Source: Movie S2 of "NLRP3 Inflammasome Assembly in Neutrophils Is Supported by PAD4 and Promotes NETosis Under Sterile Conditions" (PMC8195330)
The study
The authors isolate neutrophils from mice and human donors, stimulate them without bacteria or LPS, and ask whether the NLRP3 inflammasome, a protein complex that activates caspase-1, has any role in NETosis, the release of decondensed chromatin by neutrophils as extracellular traps.

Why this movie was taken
It shows live peripheral blood neutrophils from Nlrp3-/- mice given 4 µM ionomycin, a calcium ionophore; a companion movie shows wild-type cells. It is a single panel combining DIC (gray) with spinning-disk confocal fluorescence. Blue is DNA (SiR-DNA); red is the endoplasmic reticulum and nuclear envelope (ER-tracker). Cells sit on uncoated glass at 37°C, imaged with a 60x objective. By the methods, three images were taken before ionomycin was added, then imaging ran every 2 min for the first 80 min and every 5 min up to 4 h; no clock is printed, and whether the pre-ionomycin images are included is not stated. Scale bar 10 µm.

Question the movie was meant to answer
What happens to the DNA, the ER and nuclear envelope, and the cell outline of neutrophils lacking NLRP3 after ionomycin, and when?

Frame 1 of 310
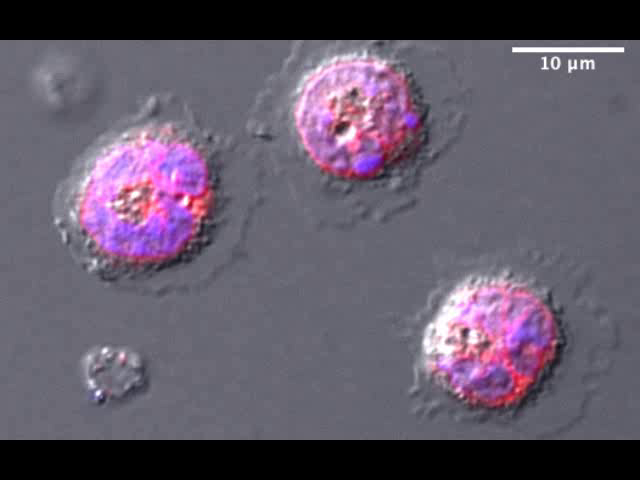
These are neutrophils, short-lived white cells that carry a lobed or, in mice, often ring-shaped nucleus in a granule-packed cytoplasm. Ionomycin lets calcium flood in; in other work this activates PAD4, which citrullinates histones and loosens chromatin, and the nuclear envelope and then the plasma membrane must open before DNA escapes as a NET. NLRP3 normally helps activate caspase-1, which can cleave the pore-former gasdermin D, so cells lacking it test whether any of these steps needs that pathway.

All three cells still hold their DNA inside, and none has released a NET. They have settled onto the glass, with rounded bodies about 10–12 µm wide surrounded by thin, ruffled membrane skirts. Their nuclei differ in form. The lower cell keeps distinct SiR-DNA lobes separated by ER-tracker-rich seams, and its neighbour at left has a broad, almost ring-shaped nucleus wrapped around a granular centre. In the upper cell, smoother SiR-DNA also encircles a granular, ER-tracker-rich centre, over an area no larger than in its neighbours (about 55 µm² against 60–80), so a flattened ring nucleus explains it better than loosened chromatin. Its two compact bright spots at the nuclear edge could be dense chromatin lobes or DNA-rich debris stuck to the cell. This frame alone cannot tell whether ionomycin is already present.

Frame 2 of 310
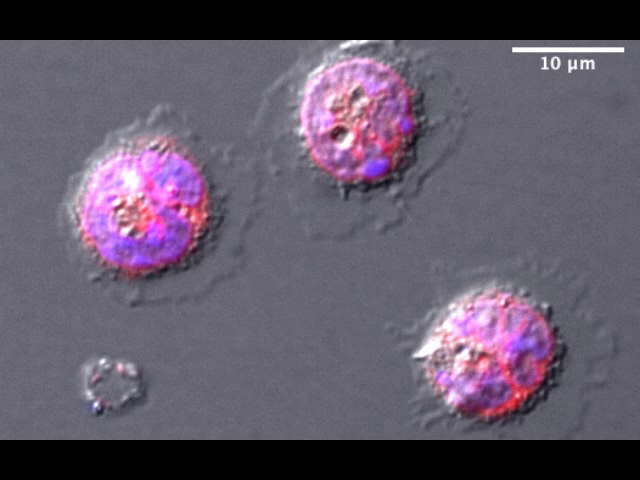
The cells are still alive at their edges while keeping their DNA enclosed. In the lower cell, a broad, smooth bulge of membrane on the granule-rich side has drawn in to a narrow pointed tip, and granules now lie closer to that edge. Such remodelling probably reflects actin-driven protrusion and retraction, possibly pulling on an attachment to the glass, and argues that this cell's cortex is still working. Its SiR-DNA lobes remain separate, with ER-tracker-rich seams between them, so its nuclear organisation has not visibly broken down.

The upper cell's body looks slightly narrower and has shifted about 0.3–0.5 µm relative to its own skirt and the glass; mild rounding or a small focus change could explain this. Its ring of chromatin and two compact spots persist, so they are stable features of this nucleus and not an ongoing change. One step does not settle whether ionomycin has been added yet.

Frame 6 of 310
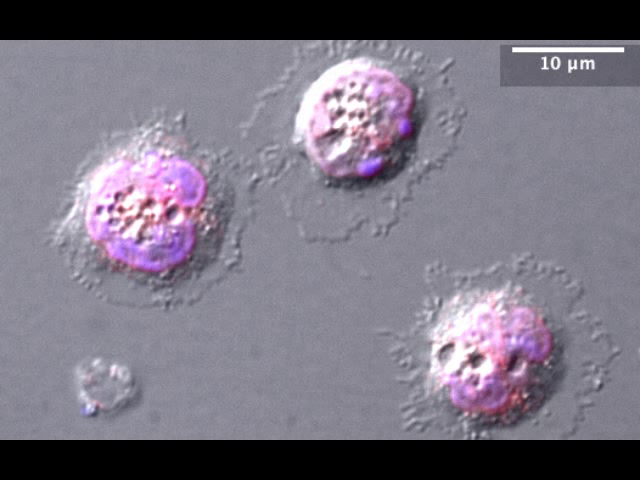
All three cells have changed together, which fits a sudden calcium rise. The optics and overlay change as well, suggesting that ionomycin was added in this gap. The first frames were therefore probably baseline, and the upper cell's ring of chromatin and two compact spots preceded the drug.

The thin skirts are now outlined by beaded, scalloped membrane, although sharper focus at the glass may exaggerate this. In other work, ionomycin makes neutrophils dismantle actin and shed microvesicles early; that may be starting here. The lower cell has lost its pointed tip, and round vacuoles or swollen granule compartments fill all three granular centres, perhaps from calcium-driven fusion.

The lower cell's continuous ER-tracker seams now look broken and punctate, possibly early ER vesiculation, though overall brightness cannot be compared safely. In the lower and left cells, SiR-DNA lobes remain separate and sharply bordered, so neither chromatin swelling nor envelope rupture is evident. The upper cell keeps its two compact spots, and no DNA has escaped.

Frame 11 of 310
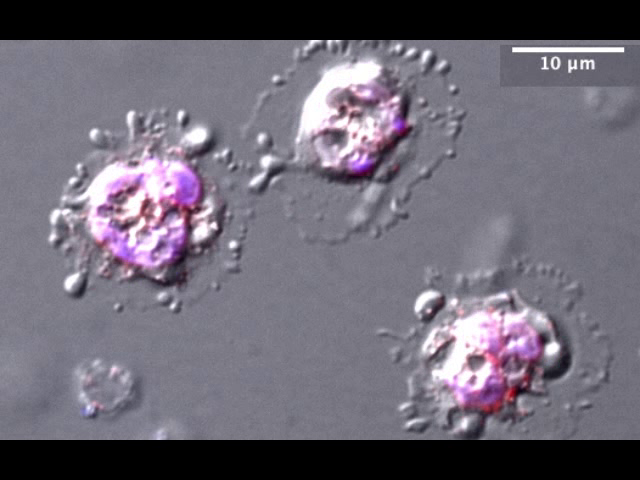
The plasma membrane is now breaking up into vesicles in all three cells, while the DNA stays inside. The fine beads along the skirts have swollen into separate round or stalked vesicles, some 1–2 µm wide, and the lower cell has pushed out larger smooth blebs beside its nucleus. This makes the earlier beading look real rather than a focus effect. Sustained calcium probably weakens the actin cortex and its membrane attachments, so cytoplasmic pressure inflates the unsupported membrane. Neutrophils lacking NLRP3 therefore still carry out this early step.

Inside the upper cell, the cluster of small vacuoles has given way to fewer, larger clear spaces, which fits fusion or swelling of compartments. ER-tracker forms coarser patches around the lower cell's nucleus, supporting ER fragmentation. The left and lower cells keep recognisable SiR-DNA lobes, though their borders are less crisp, perhaps because of the overlying granular texture. The upper cell's two compact spots persist.

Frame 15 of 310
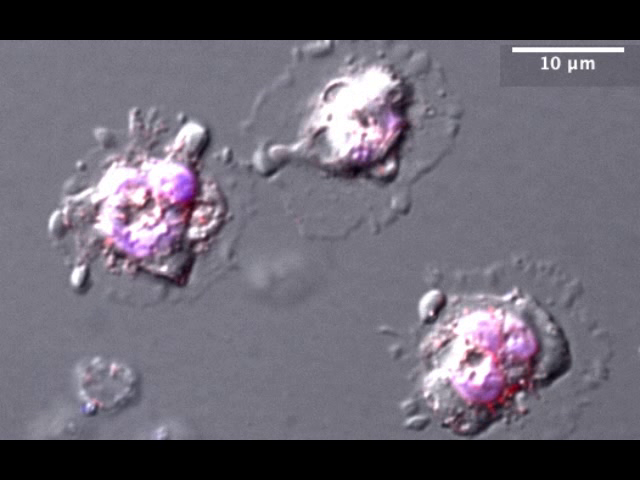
The thin skirts are losing their beads while the cell bodies draw together, so the cells seem to be moving from peripheral vesiculation to rounding. Much of the upper cell's beaded rim is now a faint line with a few larger vesicles, and the small beads between it and the left cell have largely gone. They may have been shed or fused, although a focus change could hide some. Along the upper cell's tether, small blebs have given way to a larger stalked one, and the lower cell's nuclear-side blebs now form one broad, smooth bulge, which fits membrane detaching from a weakened cortex.

The nuclei show rounding rather than spreading. The left cell's nucleus is more compact with one bulging lobe, and the lower cell's lobes are smooth and separate, so their earlier blurred borders were probably overlying texture. ER-tracker puncta persist beside the lower nucleus, fitting continued ER vesiculation. The upper cell's compact SiR-DNA spots look weaker, perhaps from dispersal or defocus. No DNA has escaped.

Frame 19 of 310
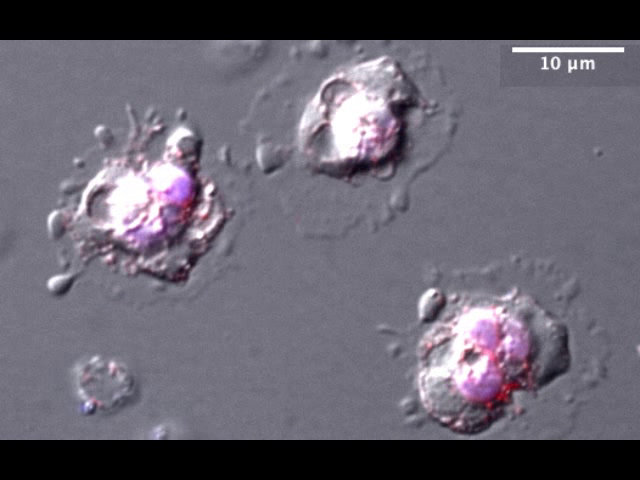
The plasma membrane is now lifting away from the cell contents while the nuclei appear to draw together. The upper cell shows this best: its tether is gone, leaving the terminal vesicle alone on the glass, and a clear, smooth-walled zone surrounds a central mass about 6 µm wide. Its two SiR-DNA spots have given way to a faint, patchy signal over that mass, perhaps chromatin gathered into a single nucleus. A clear crescent has opened near the left cell's outer edge, and smoother cytoplasm bulges beside the lower cell's granules. Cortex loss with water entry probably explains this swelling, though fused vacuoles could contribute.

The left cell's nuclear mass has drawn closer together, and the lower cell's lobes are rounder and more closely packed. This fits lobe rounding, in which separate lobes merge before chromatin expands in other NETosis work (PMC6138659). SiR-DNA dims in all three cells while vesicles on the glass stay sharp, so the nuclei are also lifting out of the imaged plane as the cells round, which makes them look smaller than they are. ER-tracker remains in coarse puncta, supporting ER vesiculation. No DNA has escaped.

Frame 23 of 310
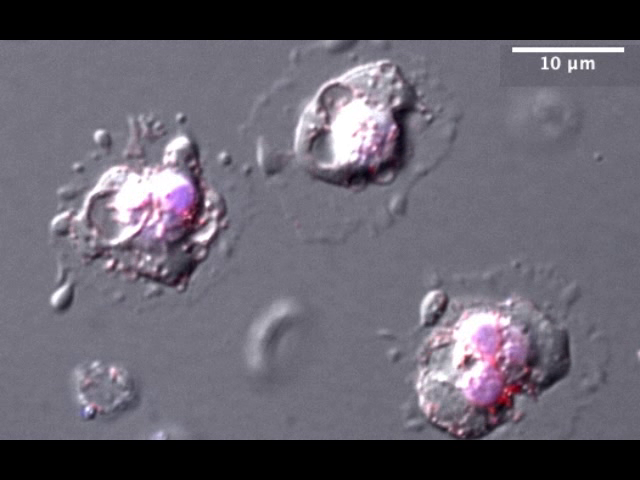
Swelling now centres on the left cell's interior, while chromatin stays packed in its lobes. That cell's clear crescent has opened into a rounded space about 3–4 µm wide. A smooth curved wall now separates it from the granular cytoplasm and reaches toward the nucleus. Such a complete boundary makes a swollen or fused vacuole more likely than a simple blister at the cell's edge, although a membrane pocket seen from above could look similar. Calcium-driven fusion and water entry are plausible causes.

The upper cell's clear spaces persist around its condensed, patchy nucleus, and small vesicles now stand out in its peripheral cytoplasm. The lower cell's SiR-DNA lobes look slightly rounder and more sharply separated, with ER-tracker puncta still concentrated beside them, so its ER remains fragmented without visible chromatin decondensation.

Shed or tethered vesicles remain around the cells, but the broad margins change little, suggesting that vesiculation has slowed. No DNA has escaped.

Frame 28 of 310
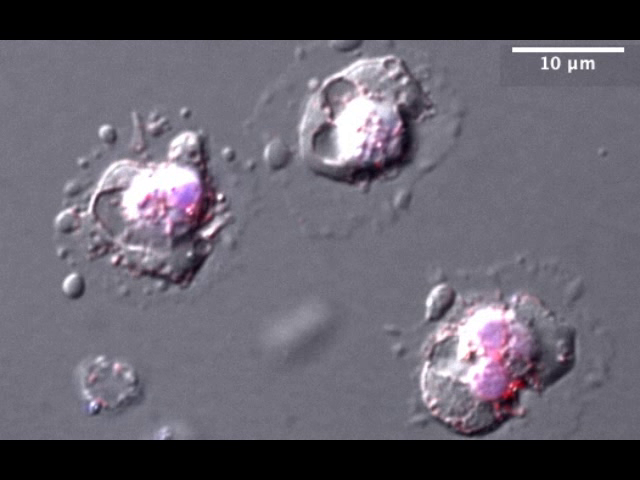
The cells are rounding up and swelling in places as tethered membrane pinches off or relaxes. The left cell's teardrop vesicle has lost its visible tail and become a sphere, and the vesicle between the left and upper cells has also rounded. Membrane no longer held by a tether or cortex takes this shape, which fits continuing actin loss.

The left cell has changed most. Its bulging margin beside the nucleus has collapsed into thin folds, and its clear compartment has enlarged: the curved wall that crossed toward the nucleus is gone, and a smooth clear zone now runs beneath the nucleus, bounded by a wall further into the cytoplasm. Fusion with a neighbouring vacuole or further water uptake probably explains this. The upper cell's clear spaces remain, the lower one rounder.

The left cell's SiR-DNA looks more compact, with ER-tracker puncta over it, and the lower cell's lobes remain separate but slightly softer-edged. SiR-DNA dims in both cells while vesicles on the glass stay sharp, so their nuclei are probably rising out of the imaged plane, and neither compaction nor softening can be read safely. Rounded lobes still appear without NLRP3, and no DNA has escaped.

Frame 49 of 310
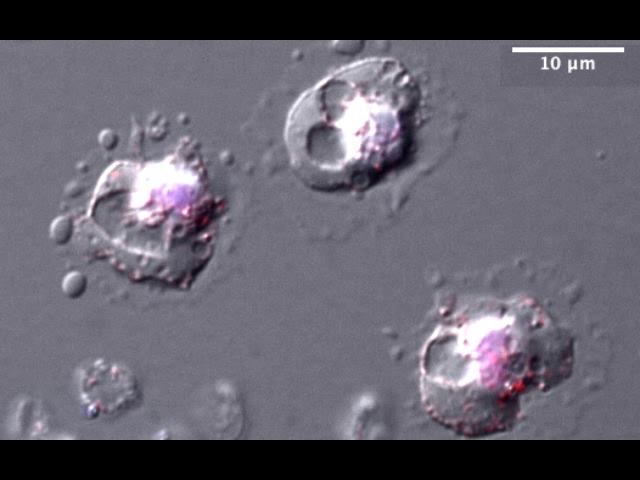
The nuclei are being carried up as the cells round, so little can be read from them here. The lower cell's two round SiR-DNA lobes, still distinct early in this interval, blur into one softer mass, which could look like the lobe merging that precedes decondensation. However, SiR-DNA falls by about a third in both the lower and left cells while shed vesicles on the glass stay sharp. The ER-tracker puncta that also stay sharp probably lie near the glass. Nuclei lifting out of the imaged plane therefore explain the soft borders better than loosening chromatin or an opening envelope. The SiR-DNA remains central, and no NET has formed.

The cytoplasm keeps swelling. The upper cell's smooth margin has advanced about 1 µm, its clear spaces are rounder, and a similar clear compartment has enlarged beside the lower nucleus. Meanwhile, the vesicle near the upper cell faded early, the lower cell's large vesicle disappeared late, and the left cell's nuclear-side bleb shrank into a granular point. Such vesicles probably burst or collapse, showing how fragile membrane without cortex becomes.

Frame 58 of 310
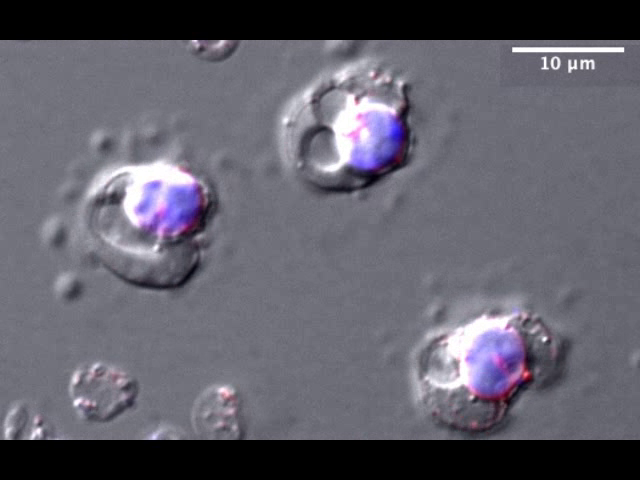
The nuclei have rounded up into compact bodies about 6–7 µm across, with their DNA still enclosed. Focus has risen above the glass, blurring the shed vesicles and sharpening the nuclei, so the stronger SiR-DNA signal cannot be read as a sudden chromatin change, and the rounding probably happened earlier, unseen. Compared with the broad, flattened nuclei of the first frames, SiR-DNA covers less than half the area.

The lower and upper nuclei are now single bodies. The lower one is clearest: ER-tracker outlines most of it and marks a short seam inside, probably an envelope fold left where lobes met. The left nucleus lags: it keeps dense SiR-DNA patches and a darker cleft with ER-tracker beside it, so its lobes have drawn together without fully merging. Lobe loss with a retained envelope fits lamina weakening and early chromatin loosening, known from other NETosis work, and evidently does not need NLRP3.

The nuclei and the clear compartments then barely change, suggesting a slow phase before any rupture. No DNA has escaped.

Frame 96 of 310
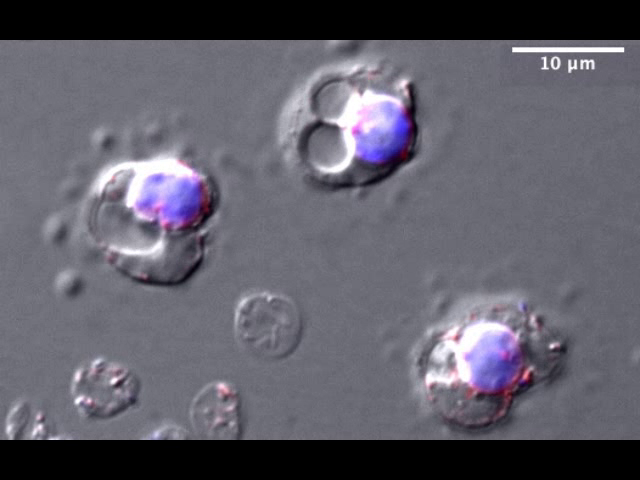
The nuclei stay closed while their chromatin evens out at different rates, and the vacuoles swell alongside. In the lower cell, the ER-tracker seam shrinks to a small spot and SiR-DNA becomes nearly uniform within a round outline, which narrows from about 7 to 6 µm early in the interval. This fits a last envelope fold smoothing out as the nucleus finishes rounding. The upper nucleus is also rounder but still patchy. The left nucleus keeps a notch lined by ER-tracker, so its lobes have still not fully merged.

The upper cell's two clear compartments widen gradually until they nearly touch, with sharp walls, supporting swollen vacuoles that are probably taking up water. The lower cell's compartment instead breaks into irregular pieces, perhaps by collapse. Tiny SiR-DNA spots at that cell's edge could be chromatin fragments or trapped dye, but they are not a NET. The round body that settled between the cells drifted in and lacks SiR-DNA, so it is not expelled chromatin.

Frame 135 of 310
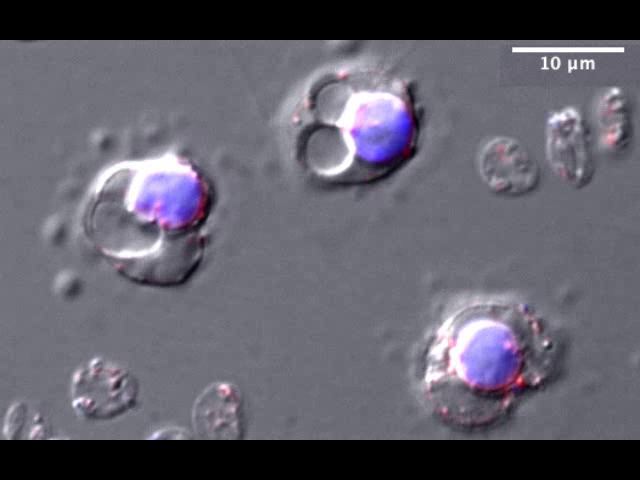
The cells remain in the slow phase, with chromatin still evening out inside closed nuclei and no visible change in nuclear size. The upper nucleus has lost most of its patchiness and become a smoother, rounder SiR-DNA mass, catching up with the lower one, which fits continued chromatin loosening. The left nucleus is more compact and its lobes blend more, but ER-tracker still lines its notch, so the lag there is real and lobe loss is incomplete. ER-tracker still edges the lower nucleus, with no gap through which DNA spills.

The cytoplasm changes more. A smooth arched wall has formed around the far side of the lower cell's nucleus early in this interval and then holds, probably a new swollen compartment or lifted membrane. The left cell's clear space bulges slightly outward, while the upper cell's two vacuoles have stabilised. The small SiR-DNA spot at the lower cell's edge persists without spreading.

The newly settled bodies lack SiR-DNA and are about red-cell sized, so they are probably anucleate cells or remnants, not NET material.

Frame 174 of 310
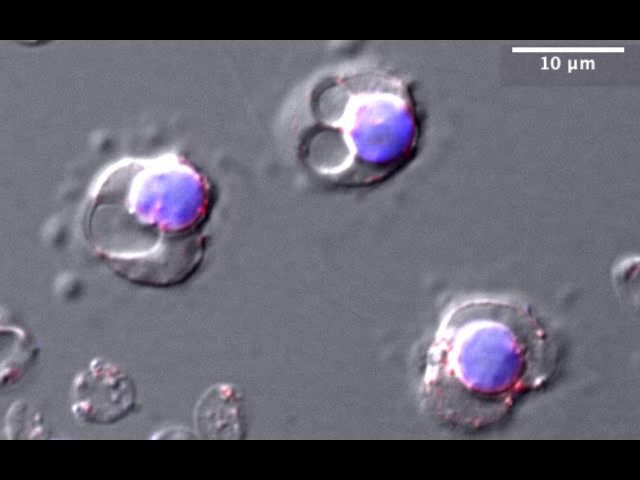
The cells are still in the slow phase: chromatin is evening out inside closed nuclei, and none has released a NET. The left nucleus is catching up with the others. Its outline has gradually rounded and its notch has become shallower, although ER-tracker still marks the remaining fold and SiR-DNA stays patchy there. This fits a weakened lamina giving way as chromatin loosens. The upper and lower nuclei stay round at about the same size, with ER-tracker along parts of their edges, so there is no sign of envelope rupture.

The upper cell's vacuoles have stopped growing and now shrink slightly: the upper one has narrowed, and the granular strip of cytoplasm outside both has thinned, leaving the cell margin close to their walls. Slow water loss or a small shift in focal plane could explain this. The left cell's compartments and the lower cell's arched wall persist, so the membranes still hold.

The small bodies beside the upper cell drifted off early, showing they were only loosely attached.

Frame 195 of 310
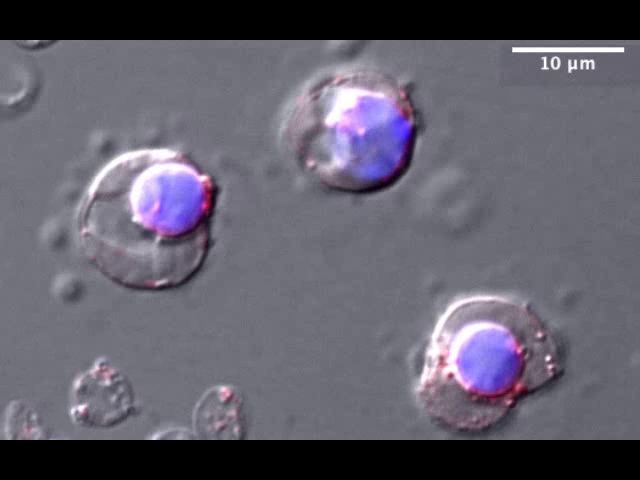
The upper cell's nuclear envelope has probably opened, ending the slow phase there. After a long stable stretch, its round nucleus abruptly gives way to a paler, angular SiR-DNA mass about 8 µm across that presses against the plasma membrane and spreads toward the vacuoles. Loosened chromatin expanding into the cytoplasm explains this better than gradual swelling. The vacuole walls fade at the same time, so internal membranes may be failing too. The DNA still stops at the cell margin, so this is intracellular release, not yet a NET, and it proceeds without NLRP3.

The left nucleus has closed its ER-tracker-lined notch and become smooth and round, finally completing lobe loss. Late in the interval, that cell's sharp vacuole walls become faint while its outline rounds out. This could mean that its cytosol is becoming dilute as the plasma membrane turns leaky, before its nucleus opens.

The lower nucleus remains round and closed, with ER-tracker along its edge, so the cells reach rupture at different times.

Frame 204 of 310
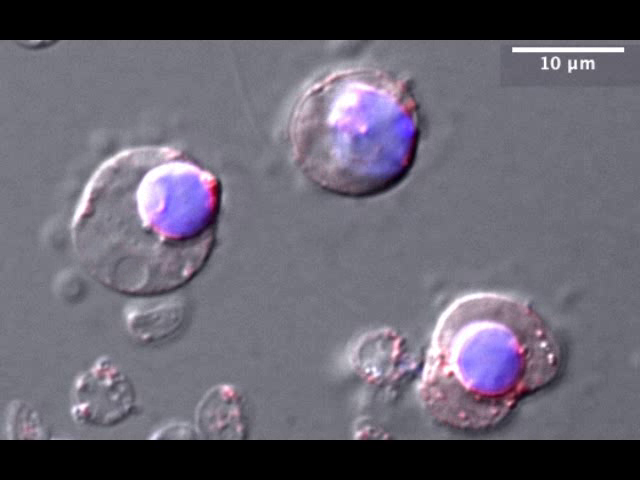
Internal membranes are now failing in two cells, and the cells swell as whole bodies. The left cell goes first: its large compartments vanish, leaving pale, nearly even cytoplasm with one small round vacuole, while its margin expands from about 12 to 13 µm. The upper cell follows abruptly at the end, losing its remaining clear space and becoming almost circular. Vacuoles probably burst or merge into the cytosol, and water enters through an increasingly leaky plasma membrane that no longer has a cortex to resist rounding.

The left nucleus stays round and closed under an ER-tracker-rich cap, so vacuole loss precedes envelope opening there. The upper cell's SiR-DNA has softer, uneven edges, supporting envelope rupture, but it spreads only slightly and stays pressed against one side. No NET has formed.

The lower cell's outline and closed nucleus change little, but a diffuse ER-tracker haze strengthens through its smooth cytoplasm, so its ER membrane may be dispersing, or dye may be reaching other contents, before it swells. The bodies newly settled beside it and the left cell have no nucleus and are not expelled chromatin.

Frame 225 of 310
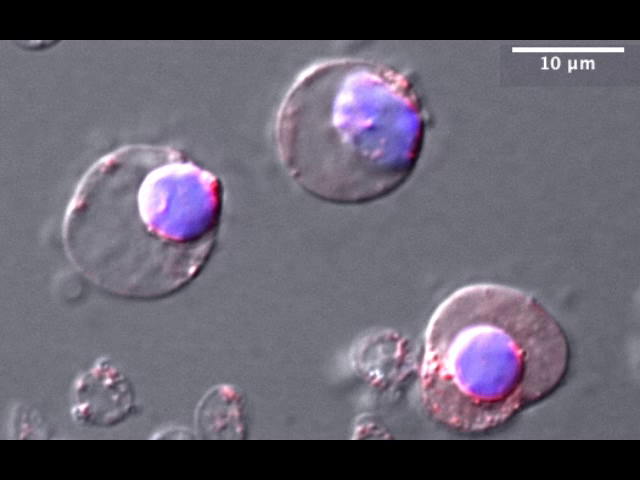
All three cells are now swelling steadily, which fits water entering through leaky plasma membranes with little cortex to resist. The upper cell widens from about 11.5 to 13 µm and becomes smoother and paler, while the left cell grows about 0.6 µm. The left cell's last round vacuole persists at first, then disappears, extending its loss of internal membranes. The lower cell has joined in: its smooth side bulges outward, loses its bright granules, perhaps by lysis or dispersal, and fills with an even ER-tracker haze, though its other side stays granular. The left cell's pale cytoplasm gains no such haze, so the ER is not handled alike in every swelling cell.

The chromatin does not follow this expansion. The upper cell's faint SiR-DNA fringe draws back into an angular mass edged by ER-tracker puncta, against the plasma membrane. Envelope remnants may hold it, or ions entering may compact it; a focal shift could contribute. Its envelope opening may therefore be partial, less free than I implied. The left and lower nuclei remain round and closed, so swelling alone has not opened them. No NET has formed.

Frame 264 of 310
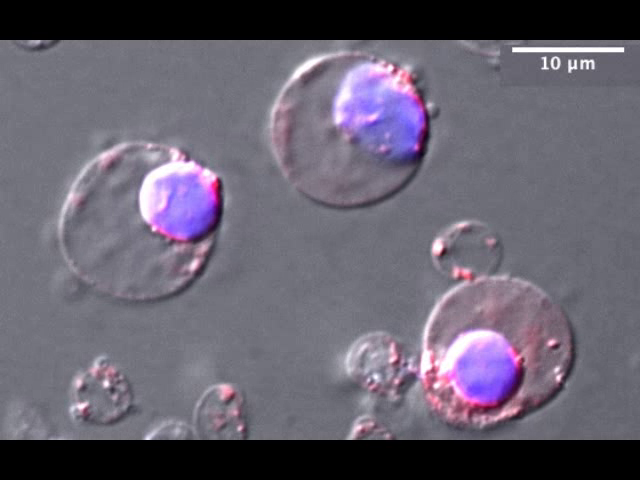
The lower cell is now following the other two into whole-body rounding, while all three keep swelling slowly. Its smooth side gradually fills out, and the indentation between that side and the granular side disappears, leaving a nearly circular margin. This fits water entry pushing out a membrane with little cortex left. A few bright granules or small vesicles appear in its smooth cytoplasm midway and persist, with a faint ER-tracker streak; contents probably spread there from the granular side, which still has not cleared. The upper cell widens from about 13 to nearly 14 µm, and the left cell gains less.

The left and lower nuclei stay round and closed, but the lower one widens slowly from about 6.3 to 6.6 µm, so it takes part in the expansion a little; looser chromatin or water entry could explain this. The upper cell's SiR-DNA mass broadens slightly and moves outward with the margin, still bordered by ER-tracker puncta, which supports only partial envelope opening. The plasma membranes still contain all the DNA, so no NET has formed. The vesicle-like body that drifted onto the lower cell lacks SiR-DNA and arrived from outside, so it is not a bleb or expelled chromatin.

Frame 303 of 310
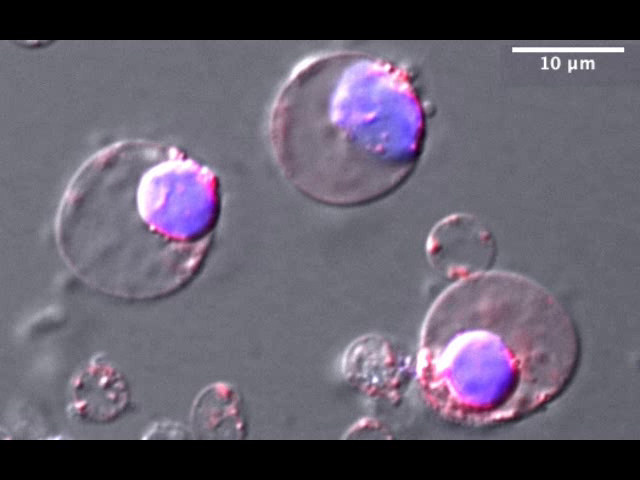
The cells seem to be settling into a swollen state with their DNA still enclosed. The lower cell, last to round up, is still taking in water: its smooth side advances and it widens by about half a micrometre to around 13.5 µm. The left cell gains little and the upper cell has stopped, so water entry has probably nearly balanced out, or these membranes are now too leaky to hold a pressure difference.

The lower cell is also clearing its smooth cytoplasm of bright bodies. Early in this interval the inner one fades and the outer one flattens against the margin, probably by swelling, lysis or fusion, though a change in depth is possible.

The left and lower nuclei stay round and closed, widening by no more than about 0.2 µm. The upper cell's SiR-DNA mass nearly keeps its size between ER-tracker puncta and the plasma membrane, so its partial envelope opening has stalled. Without NLRP3, these cells rounded their nuclei and one probably opened its envelope, but no NET has formed. Three cells alone cannot tie that missing last step to NLRP3.

